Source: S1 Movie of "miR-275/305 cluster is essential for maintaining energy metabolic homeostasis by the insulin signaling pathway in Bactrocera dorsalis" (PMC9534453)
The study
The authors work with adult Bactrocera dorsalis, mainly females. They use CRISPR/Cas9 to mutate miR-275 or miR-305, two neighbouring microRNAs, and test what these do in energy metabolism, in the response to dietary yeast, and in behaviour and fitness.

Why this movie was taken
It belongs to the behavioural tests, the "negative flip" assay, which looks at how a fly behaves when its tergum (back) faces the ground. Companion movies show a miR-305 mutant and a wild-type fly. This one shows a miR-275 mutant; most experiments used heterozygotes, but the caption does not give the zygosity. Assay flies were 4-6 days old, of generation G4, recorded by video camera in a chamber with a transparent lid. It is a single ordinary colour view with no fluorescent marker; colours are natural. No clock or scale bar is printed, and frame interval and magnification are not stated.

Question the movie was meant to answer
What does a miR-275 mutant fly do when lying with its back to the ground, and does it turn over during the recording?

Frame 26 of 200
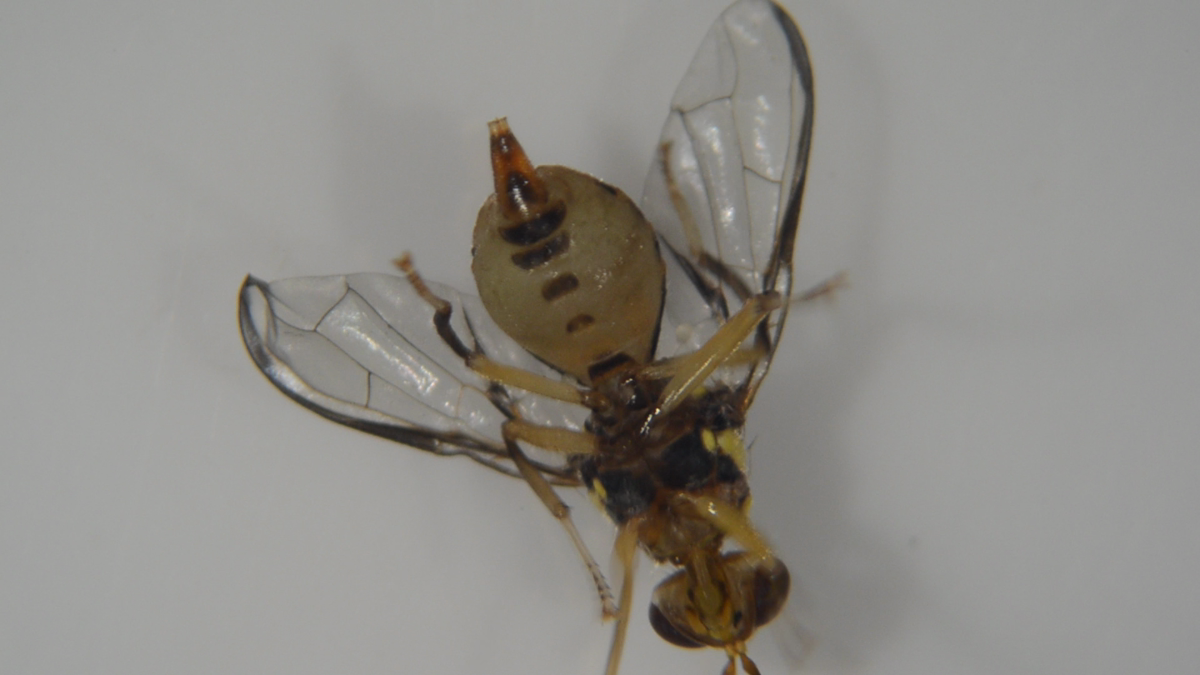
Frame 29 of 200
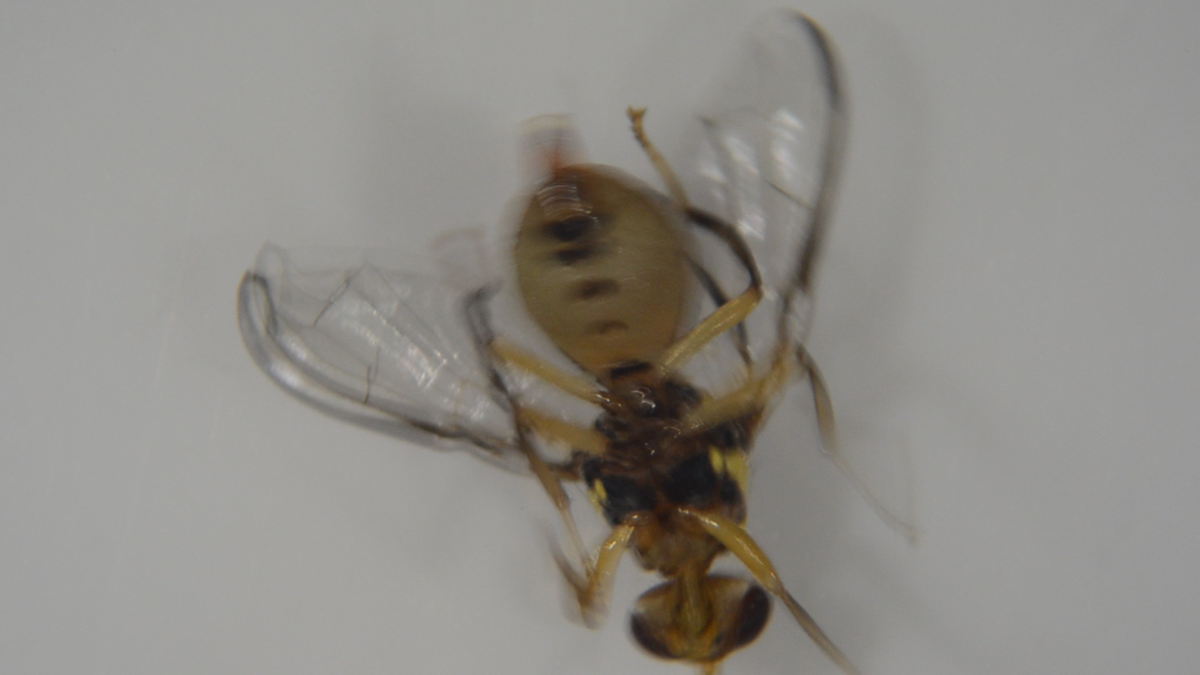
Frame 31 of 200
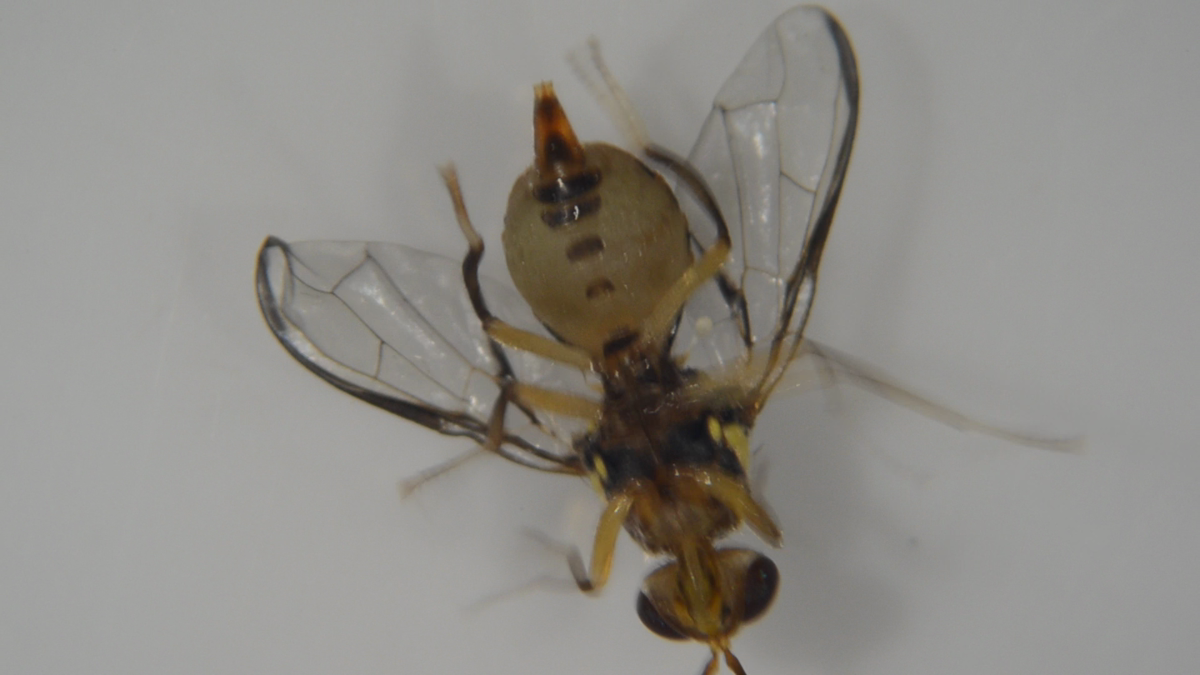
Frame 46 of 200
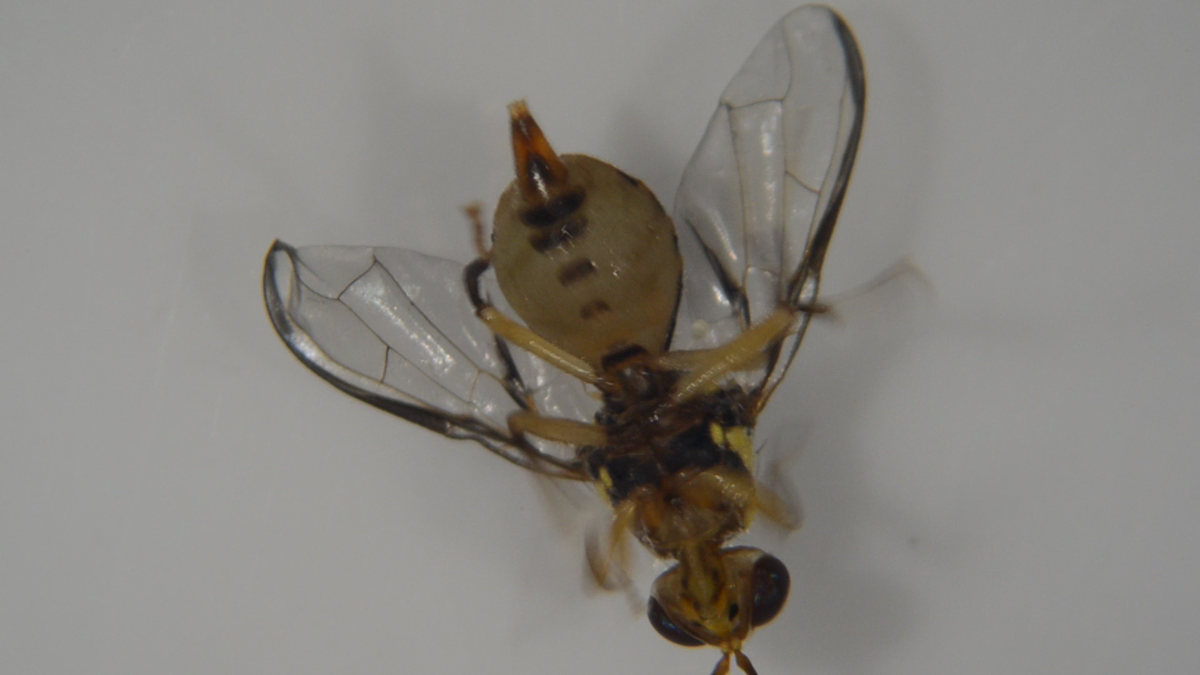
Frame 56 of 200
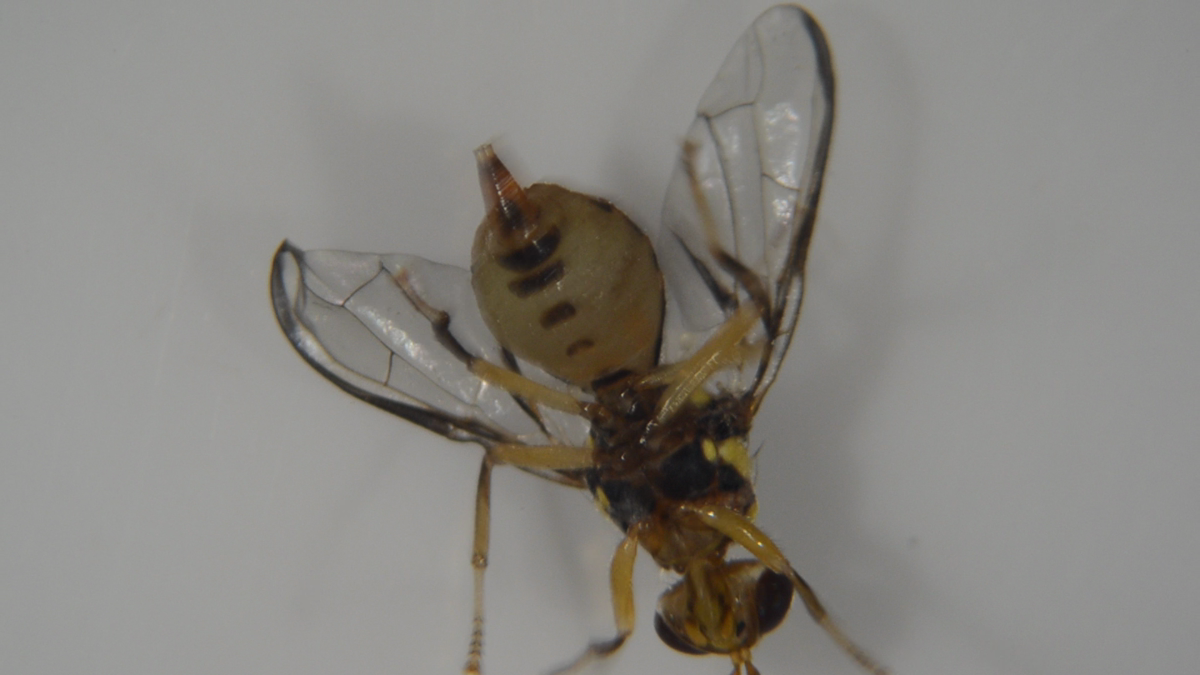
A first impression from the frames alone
Bursts come at near-even intervals, then closer together, then stop. Seen in frames and notes: whole-body bursts begin near frames 26-29, 56-57, 85, 116, 133-135 and 150-151. The first three intervals are close to 30 frames, the next two about 16-19. No full burst follows from 156 to 200, although the leg-crossing posture returns. Established: insects can produce struggling in bouts. Inference: a slow motivational or central rhythm may gate the bursts, with escalation and then fatigue or a shift to rest. The two closest-spaced bursts are also the two strong shaking ones. With six bursts and an unknown frame interval this is suggestive only.

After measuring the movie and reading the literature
Upturned mutant fly makes six discrete righting heaves
One mutant fruit fly lying on its back makes six separate slow-push-then-snap heaves, the first four about 30 frames apart and the last three about 17 apart, and then stays in a shifted position making smaller movements; six events in one fly cannot show whether a clock, tiredness or the mutation sets this timing.

What cannot be tested comes first. There is one miR-275 fly, no inverted wild type, no side view and no frame rate. A clock, fatigue, wing loading and an effect of the mutation are therefore all untested.

What is seen is clear. The fly lies on its back on spread wings and does not turn over in 200 frames. Among continuous leg flailing there are six whole-body heaves, with trunk displacement peaking at frames 28, 57, 86, 119, 135 and 154. Change over the abdomen gives the same six to within a frame. Intervals are 29, 29, 33, 16 and 18-19, so the first reader's timing is right.

Each heave is a slow headward creep of 17-29 pixels over 4-10 frames, then a fall back, incomplete after the sixth. In 6 of 6 ramps the left wing tip moved less than the trunk; in only 2 of 6 did it jump clearly at the snap. I infer failed righting attempts braced on the wings. Overturned cockroaches do this: they pitch up on opened wings, fail and try again (PMC8315797).

The reader's interpretation is weaker. Heaves do not escalate: the fourth and fifth are the smallest, only the sixth is larger. The ending is a 46-frame tail with a smaller movement at 167. The trunk stays 14-20 pixels headward of where it rested before, so changed support, a pause and tiredness look alike. A silence that long has chance probability 0.06-0.20, and the three longest gaps come first in one of ten orderings.

On regularity the evidence is mixed. Over all five gaps, evenness has chance probability 0.01-0.16, depending on the minimum spacing assumed. But three consecutive gaps as even as the first three arise by chance only 1-5% of the time, and the trunk signal correlates with itself at 30 frames but not at 60. That favours some regularity in the first four heaves and does not reveal its source. These tests were chosen after looking, and smaller sub-events blur the count.

Artefacts do not make the heaves: a floor speck is still, no frames repeat and exposure steps fall elsewhere. Uneven sampling remains possible.

The pattern is absent in the only other testable movie: the miR-305 fly gives no trunk excursion at the setting that finds all six here. The wild-type movie shows only tumbling flies.

The source paper reports long struggling and plots accumulated struggle time (Fig 4A); I found no bout structure in the passages read. This is a real but modest detail of a known kind, seen in one fly.

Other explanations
(a) Slow central rhythm gating heaves, about 12%. For, and against my null reading: the first three gaps agree within 33/29; random placement gives any three consecutive gaps that even with P = 0.011, 0.017, 0.024, 0.029, 0.037, 0.050 for dead times 0, 5, 8, 10, 12, 15 frames, and autocorrelation reaches 0.43 at lag 30. Against: the gaps then halve; over all five gaps CV is 0.30, P = 0.011, 0.042, 0.089, 0.155 for dead times 0, 8, 12, 15; no recurrence at lag 60 (about 0.03). Five of six heaves last about 5-12 frames from 20% rise to half fall, so the lower dead times are fairest and chance alone is not a comfortable account. All these tests were chosen after seeing the data.
(b) A 15-18-frame beat with skipped beats, about 5%. For: gaps of 29-33 are near twice 16; weak events near 46, 101, 167. Against: none near 72; others at 20, 80, 112, 144 do not fit.
(c) Acceleration then fatigue, about 10%. For: movement is lowest at the end. Against: 3 longest gaps first has permutation P = 0.10; end gap of 47 or more has P = 0.06-0.20; heaves 4 and 5 are the weakest and 6 the strongest; legs still move. A changed support or a pause would look the same. The joint tight-then-short pattern (P about 0.001) was picked afterwards and is not confirmation.
(d) Camera, splice or exposure artefact: unlikely for the heaves themselves; uneven sampling could still distort intervals.
(e) Effect of miR-275 loss: untested.
These concern timing and are not exclusive of righting attempts.

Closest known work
Nearest: PMC8315797 (opened by passages). Discoid cockroaches on their backs repeatedly open and push wings, pitch up, fail and retry with legs flailing. Same: discrete repeated failed attempts. Differs: another insect, unmutated, known frame rate; abdomen-tip height showed an autocorrelation peak only at zero lag (one animal, one trial), so not periodic there. What is left as new: the six-heave train in one tephritid fly, with its intervals.
PMC8059585 (opened by passages): review treating righting transitions as stochastic.
PMC8694699 (abstract and keyword passages): slow nested rhythm (about 2 s bouts) in Drosophila grooming, not righting.
PMC5500149 (opened by keyword): over 40% of Drosophila miRNA mutants alter larval righting time; no text hit for miR-275 or miR-305; no bouts.
PMC6710004 and PMC11428466 (listings only): miRNA-Hox control of self-righting; lanternfly leg-mediated righting.

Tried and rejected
Camera drift (speck fixed); exposure steps as cause; repeated frames; threshold choice for the six; amplitude escalation (rejected); repeat in S2 (0 trunk excursions); wild-type comparison in S3 (not possible). My first wing-tip trace and thorax template were unreliable early in the file and are withdrawn; wing replaced by a check. My earlier statement that minimum spacing explains most of the evenness is narrowed: it does so only for all five gaps at long dead times. The statement that wings jump at several snaps is narrowed to 2 of 6.

